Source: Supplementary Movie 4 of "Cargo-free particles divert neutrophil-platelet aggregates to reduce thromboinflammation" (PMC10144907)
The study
The authors inject drug-free polymer particles into the blood and test whether they change how platelets and leukocytes attach to inflamed vessel walls, in human blood flow chambers and in living mice.

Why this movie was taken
It shows one treatment group in the mouse experiments. A 3-4 week old female C57BL/6 mouse received lipopolysaccharide (LPS, 5 mg/kg) into the abdomen to cause systemic inflammation. Two hours later it received untargeted, isotype-antibody-coated 2 µm polystyrene particles (10 mg/kg) behind the eye ('UT intervention'). At three hours, under anaesthesia, a mesenteric vessel about 150 µm wide was filmed with a 25x objective. Blue: neutrophils (Ly6G antibody, Brilliant Violet 421). Red: platelets (GP1b antibody, DyLight 649). Green: particles (FITC). Single view, 60 frames; the printed clock runs from 0 to about 52 s, roughly 0.9 s per frame (the methods state 100 ms intervals). Scale bar 10 µm.

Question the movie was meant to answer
When particles are given after inflammation has begun, how do neutrophils, platelets and particles behave in the vessel, and do any stay attached to its wall?

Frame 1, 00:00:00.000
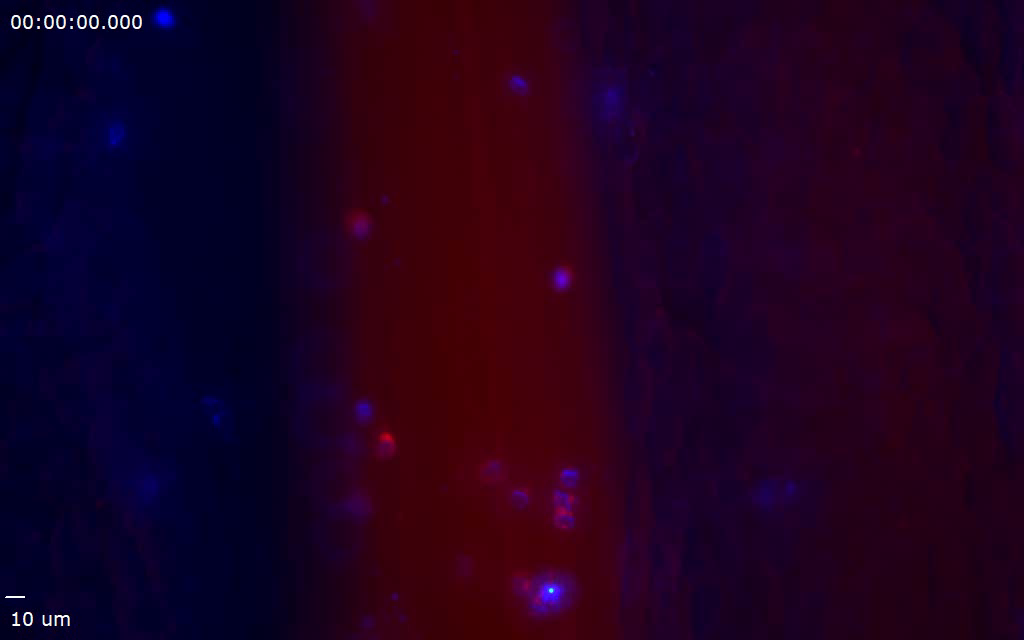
This mesenteric vessel, probably a venule, carries blood past endothelium inflamed by LPS three hours earlier. In inflamed venules generally, the endothelium displays selectins, ICAM-1 and von Willebrand factor. Neutrophils tether and roll on selectins, then arrest through integrins, while platelets bind the wall or the neutrophils, largely through P-selectin–PSGL-1 and GPIb–Mac-1, and so reinforce recruitment. The particles carry no targeting ligand, so any effect would probably come from colliding with leukocytes or being captured by them, which could keep those cells off the wall. Here they arrived after inflammation had begun, so the test is whether they alter adhesion already under way.

The vessel is already inflamed but open. GPIb signal fills the lumen as a haze, as expected from fast-moving platelets blurred together, with no occluding thrombus. About a dozen Ly6G-positive neutrophils are resolved as round cells, many toward the sides of the lumen, and several carry GPIb signal, suggesting bound platelets. A few neutrophils form a short row, and near them lies a larger neutrophil–platelet cluster holding one intense FITC-positive point, about 2–3 µm across, most likely a single particle. Its glare also fills the Ly6G channel, so the cluster may contain fewer neutrophils than it seems. Fainter Ly6G-positive cells outside the lumen may have emigrated. Sharp outlines suggest slow or arrested cells, but one frame cannot separate rolling from firm adhesion.

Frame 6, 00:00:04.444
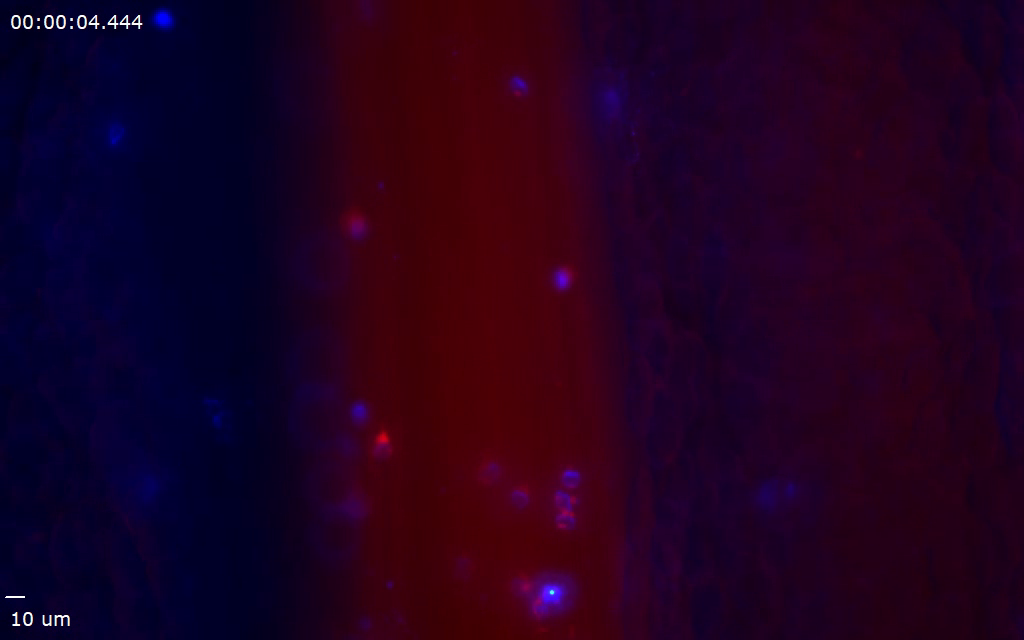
Most of the resolved neutrophils in the lumen are now best read as firmly arrested, not rolling. Over 4.4 s each stays within about 2 µm of its starting place, including the short row. In other inflamed mouse venules, even slow selectin-mediated rolling, at a few µm/s, would carry a cell a cell diameter or more in this time. β2 integrins bound to endothelial ICAM-1 probably hold these cells against shear. The small sideways shifts near one wall are shared by neighbouring cells, so they fit vessel movement better than crawling.

GPIb signal stays with several arrested neutrophils, including a bright cap on one cell, which suggests that bound platelets also resist the flow. Other faint GPIb spots appear for only one frame, as expected for free platelets being swept through the open lumen. The larger cluster keeps its FITC-positive point in place, so the particle is retained there against the flow, although the movie cannot tell whether it is held by the neutrophils, the platelets or the wall. No further particle visibly attaches, and no neutrophil clearly detaches.

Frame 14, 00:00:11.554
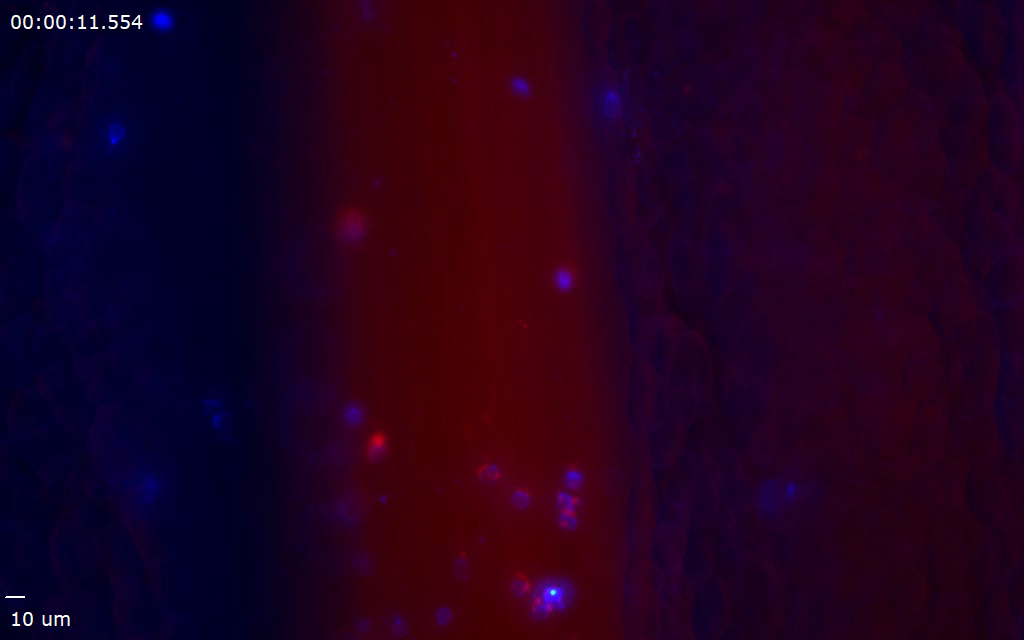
A new neutrophil arrives and nearly stops, while smaller bodies creep along the inflamed wall and most neutrophils stay arrested. From the upstream end near the cluster, an 8 µm Ly6G-positive cell comes into view at about 8 s and slows from about 3 to 1 µm/s by 11.6 s, as expected if β2 integrins begin to take over from selectins; it has not clearly stopped. One small GPIb-positive spot, probably a platelet, advances about 38 µm in 4.4 s, away from the neutrophil–platelet cluster. A Ly6G-positive body about 3 µm wide, perhaps a neutrophil fragment, moves the same way in steps, covering about 45 µm in 7 s. Free flow in venules is typically far faster, so both are probably slowed by short-lived bonds such as GPIb–von Willebrand factor or selectin–PSGL-1.

Their shared direction suggests that blood flows away from the cluster. At the upstream end, a few more Ly6G-positive cells become visible and may be new arrivals, but it is too soon to call them adherent. GPIb-positive rims on arrested neutrophils look crisper, largely because focus shifted, so they do not prove new platelet binding. The FITC-positive particle stays in the cluster, and no other particle visibly attaches.

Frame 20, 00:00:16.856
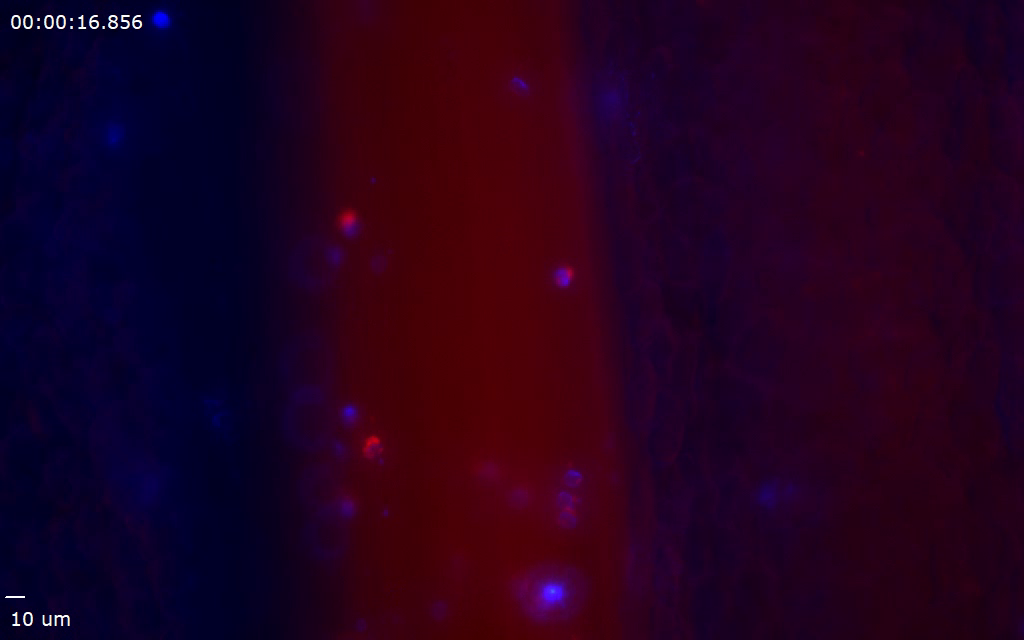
Neutrophil recruitment is continuing: two Ly6G-positive cells roll past arrested neutrophils along the inflamed wall. Tracked from the upstream end over 5.3 s, they cover roughly 160 and 185 µm, or about 30 to 35 µm/s. In mouse cremaster venules, P-selectin-dependent rolling averages 33 µm/s (PMC3102115), so these speeds fit P-selectin–PSGL-1 bonds that form and break quickly. One roller passes beside the GPIb-capped neutrophil without stopping, so a neighbour with bound platelets does not guarantee capture. Probably neither roller has activated enough β2 integrin to arrest. The neutrophil that recently came in beside the cluster behaves differently: it advances only about 6 µm and makes no further progress after about 14 s, so it appears to have arrested, probably through integrins.

The creeping Ly6G-positive body reaches the same GPIb-capped neutrophil and lodges on its edge at about 15 s, so this cell can hold small passing bodies though it did not hold the roller. The other arrested neutrophils keep position, and several still carry GPIb signal. One small GPIb-positive spot drifts downstream at about 10 µm/s before fading, consistent with a platelet making brief wall contacts. The particle dims in place and the cells at the opposite wall sharpen because focus shifted. No new particle visibly attaches.

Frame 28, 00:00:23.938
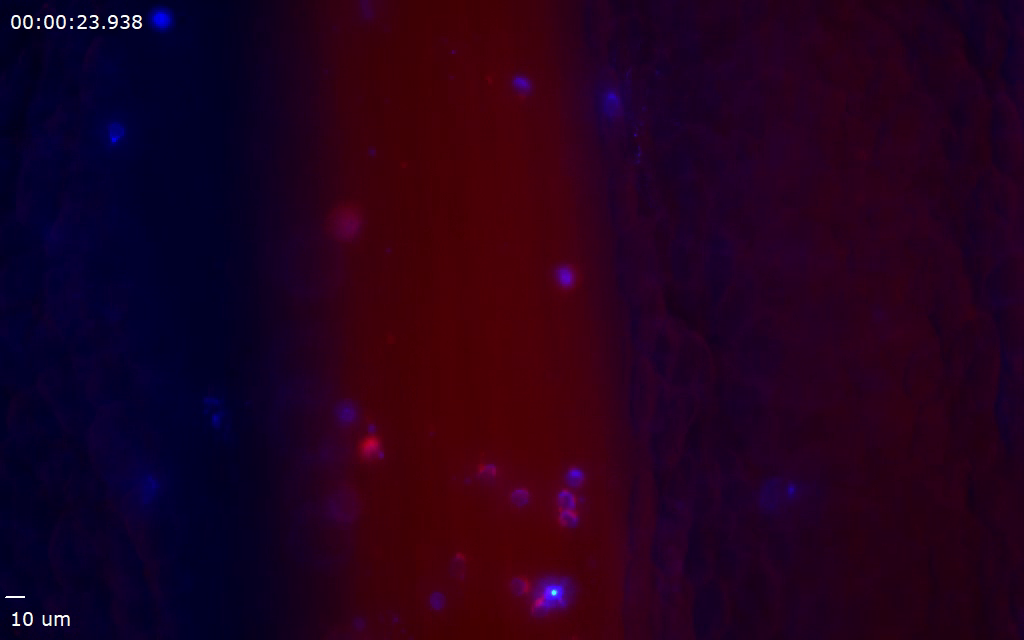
A fast roller brakes without arresting. One of the two neutrophils that came through at about 30 µm/s now averages 8 µm/s over 4.4 s as it reaches the next GPIb-rich neutrophil downstream, almost pauses beside it for about a second, then rolls on. It probably forms more or longer-lived bonds there, perhaps as chemokine signals or contact with the adherent cell briefly engage β2 integrins. The other fast roller leaves at about 35 µm/s, and a third Ly6G-positive cell rolls along the opposite wall past the row at roughly 25 µm/s, so bond strength differs between cells and changes within one cell. The new neutrophil beside the cluster has moved only about 2 µm since 14 s and looks arrested.

Tiny Ly6G-positive bodies are also held for short times. One creeps about 14 µm downstream after holding still for a few seconds; another arrives quickly and stops just past the upstream GPIb-capped neutrophil by about 19.5 s. As focus moves through the vessel, GPIb-positive patches become clear on neutrophils around the row and at the cluster's edge, supporting bound platelets; the dimming cap is not evidence of platelet loss. The particle's FITC signal fades and then sharpens in place with the same focus change. Saturated Ly6G does not explain it, because an equally saturated neutrophil outside the vessel gives no FITC signal. No other particle visibly attaches.

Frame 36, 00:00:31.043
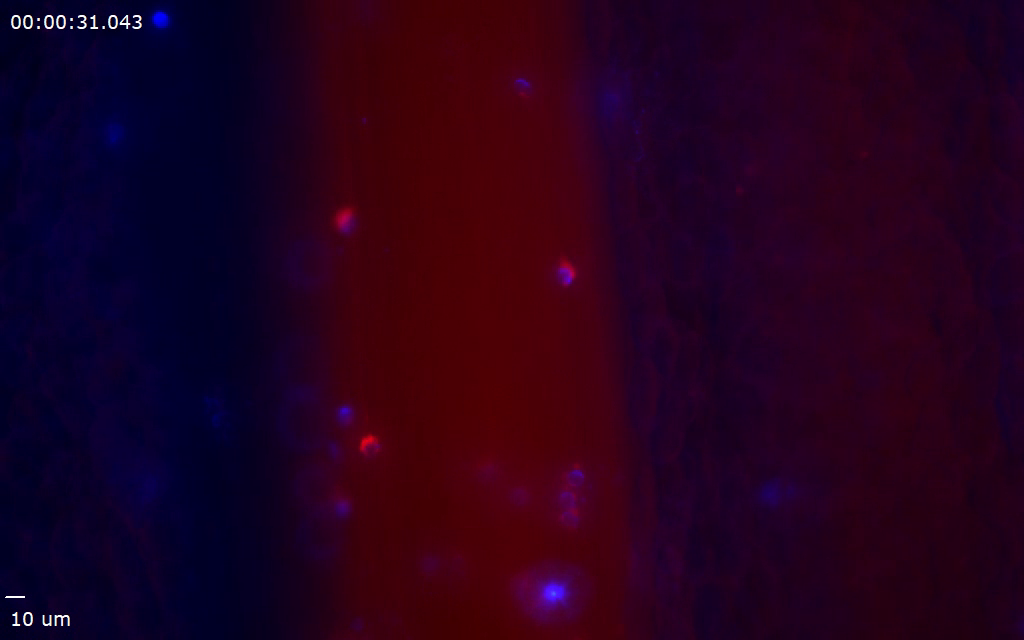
An arrested neutrophil comes loose. The cell that entered near the cluster at about 8 s and held its place from about 14 to 24 s now moves about 20 µm downstream in 7 s, at first 1–3 µm/s and faster at the end. Its integrin bonds probably failed before they were reinforced, returning it to selectin-supported creeping. The longer-standing arrested neutrophils, including the row, hold position, so adhesion strength differs between cells on the same endothelium.

The tiny Ly6G-positive body that was held just past the upstream GPIb-capped neutrophil also breaks free, speeding up from about 6 to over 30 µm/s before it is lost. Another, farther downstream, advances about 16 µm, mostly in the first half, then nearly stops, as expected if a few tethers break and re-form. As focus shifts, two neutrophils along one wall show GPIb-positive caps on their downstream sides, probably bound platelets revealed, not newly recruited. In other inflamed venules, neutrophils gather PSGL-1 into a protruding domain that captures P-selectin-bearing platelets, which could explain such patches. The neutrophil on the opposite wall instead carries its patch on the flank facing the wall; extra GPIb signal downstream of it appears only at the last moment, as it did briefly at 5 s, so it may be a passing or tethered platelet. The particle's FITC signal dims with focus but stays in place, and no other particle visibly attaches.

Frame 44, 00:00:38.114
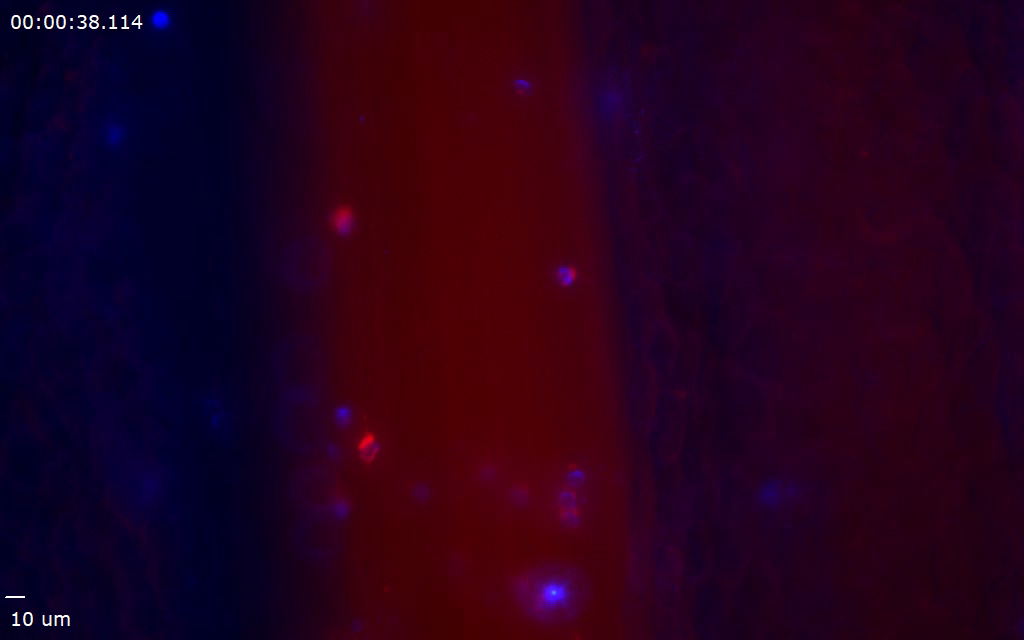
The neutrophil that came loose keeps rolling beside stable arrest. Now faint because it lies out of focus, probably on the vessel's near or far wall, it moves about 37 µm downstream in 7 s. It averages about 5 µm/s but creeps at 3–4 µm/s for the first half, then reaches about 8 µm/s. Uneven rolling fits a few selectin bonds, perhaps with partly activated β2 integrins, whose breakage briefly outpaces new bonding. The other arrested neutrophils, including the row, hold position, so its release is not part of a general loss of adhesion.

On the opposite-wall neutrophil, the brief GPIb flare downstream is gone within a second, while the patch on the flank facing the wall remains, as before the flare. This fits bound platelets that stay put plus one platelet that passed or let go, not a cap that changed sides. The downstream caps on the two neutrophils along the other wall persist. A small GPIb-positive spot, probably a platelet, drifts past the row at roughly 10 µm/s; whether it is captured there is unclear. The particle stays in the cluster, its FITC signal weak but present, and no other particle visibly attaches.

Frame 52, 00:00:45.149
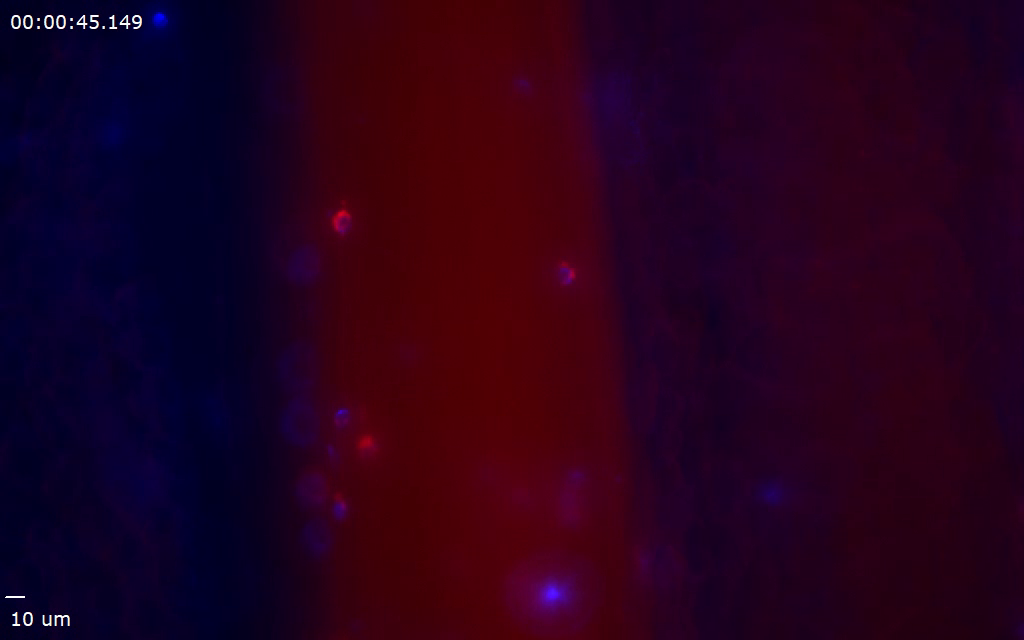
Rolling without re-arrest continues. The neutrophil that held for about 10 s and then crept away advances about 68 µm downstream, averaging between 9 and 10 µm/s and varying between roughly 7 and 12 µm/s. It passes neutrophils already arrested at the wall, one with a large GPIb-positive patch, without pausing. It has sped up since the previous interval, so its path runs from arrest through creeping to faster rolling, the reverse of the usual order. Probably its selectin bonds keep breaking before enough β2 integrin re-engages ICAM-1.

The longer-standing arrested neutrophils stay put. Dim, hollow Ly6G-positive bodies behind them along the same wall also hold position as focus moves toward them, so they are probably additional adherent cells at another depth, and my initial count of about a dozen was too low. GPIb signal sharpens on one of the focused neutrophils there, mainly on its downstream side, which shows bound platelets more clearly but not necessarily new binding. On the opposite wall, a small GPIb-positive spot stays just downstream of a neutrophil for about 3 s, as a platelet on a short tether would. The particle's FITC signal spreads and becomes faint as focus leaves the cluster, so it is not evidence of loss, and no other particle visibly attaches.

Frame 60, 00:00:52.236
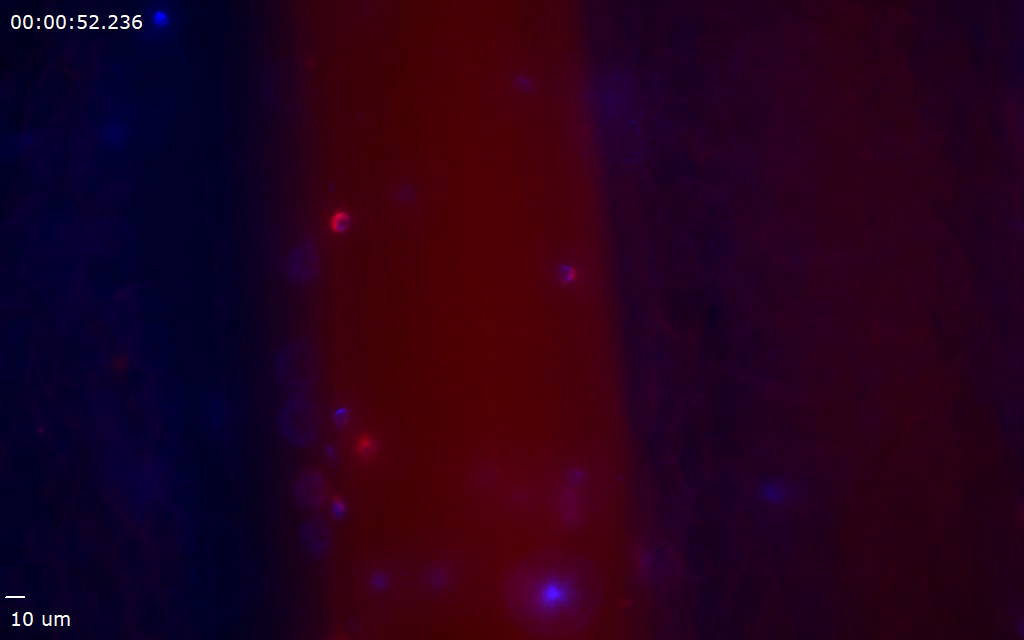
Recruitment is still going on as the recording ends: two Ly6G-positive cells enter from upstream and slow or roll along the wall. The one nearer the wall that bears the GPIb-capped neutrophils drops from roughly 12 to 1 µm/s within about 4 s, as expected if β2 integrins begin to engage ICAM-1, but such a stop may not last, as the earlier neutrophil showed. The other, nearer the cluster, keeps moving at about 5 µm/s. The neutrophil that had broken its arrest covers another 82 µm at about 12 µm/s and passes the GPIb-capped neutrophils without stopping, so cells on the same endothelium still differ in how strongly they bind.

The arrested neutrophils hold throughout and several keep GPIb signal, so these platelet–neutrophil contacts outlast the recording while the lumen stays open. The particle's FITC signal is now faint and spread because the cluster is out of focus, yet it is still centred where it was sharp and saturated earlier, so one particle has probably stayed captured for the whole recording. No other particle is seen attached, and this group alone cannot show whether the particles reduced adhesion.

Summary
LPS-inflamed endothelium generally displays selectins and ICAM-1: selectin bonds let neutrophils roll, and β2 integrins then arrest them. Neutrophils can also bind platelets, largely through P-selectin–PSGL-1. This movie fits that system, although it labels none of these adhesion molecules.

At least a dozen neutrophils, including a short row and a neutrophil–platelet cluster holding one particle, were on the wall at 0 s. Most were arrested by 4 s and held to 52 s, several carrying GPIb signal, while the lumen stayed open. Other neutrophils kept arriving from upstream. Two rolled through at about 30–35 µm/s by 17 s, and one of them then braked to about 8 µm/s; a third passed along the opposite wall at about 25 µm/s. One neutrophil entered at about 8 s, stopped from about 14 to 24 s, then crept away and quickened to about 12 µm/s by 52 s. In the last 7 s two more entered, one slowing to about 1 µm/s. Small Ly6G- or GPIb-positive bodies crept or briefly held. Focus drift accounts for much of the apparent change in GPIb and FITC signal.

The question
The movie answers this partly. For neutrophils it is clear: many stay attached from 0 to 52 s, others roll by, and one arrests for about 10 s and is then lost to rolling. Platelets stay on several arrested neutrophils, best seen at 11.6, 38.1 and 52.2 s, while other small GPIb-positive bodies pass. Lasting attachment of platelets directly to endothelium is not shown.

For particles, one FITC-positive body stays in the neutrophil–platelet cluster from 0 s. It is sharp and saturated at 0, 11.6 and 23.9 s and fades only as focus leaves it. Saturated Ly6G is not the explanation, since saturated neutrophils elsewhere here and in the LPS-only movie give no FITC signal. Whether neutrophils, platelets or the wall hold it cannot be told. No other particle is seen, attached or flowing, but fast or out-of-focus ones could be missed. Whether the particles changed adhesion needs counts from the untreated and targeted groups.

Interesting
First, arrest is reversible: one neutrophil held for about 10 s, then rolled away ever faster, while its neighbours stayed. Its integrin bonds may have failed before they were reinforced. The sequence is well supported, its cause is a guess. Tracking with β2-integrin activation reporters, or blocking LFA-1, would help.

Second, GPIb signal forms one-sided caps on some arrested neutrophils. Two on one wall keep downstream caps, and one on the opposite wall keeps its patch on the flank facing the wall, with brief downstream flares (5, 31 and 41–45 s) that may be tethered platelets. Neutrophils may polarise PSGL-1 and capture platelets there. I am confident of the asymmetry, but not of its cause. Fast z-stacks with PSGL-1 labelling and P-selectin blockade would test this.

Third, tiny Ly6G-positive bodies about 3 µm wide creep, pause and sometimes accelerate. One lodged on a platelet-capped neutrophil at about 15 s and was still there at 31 s; another was held just past the same cell for about 4 s, then escaped. They could be neutrophil fragments, vesicles or antibody aggregates, so confidence in their identity is low. Membrane and nuclear dyes, an isotype-antibody control and faster imaging would distinguish these.

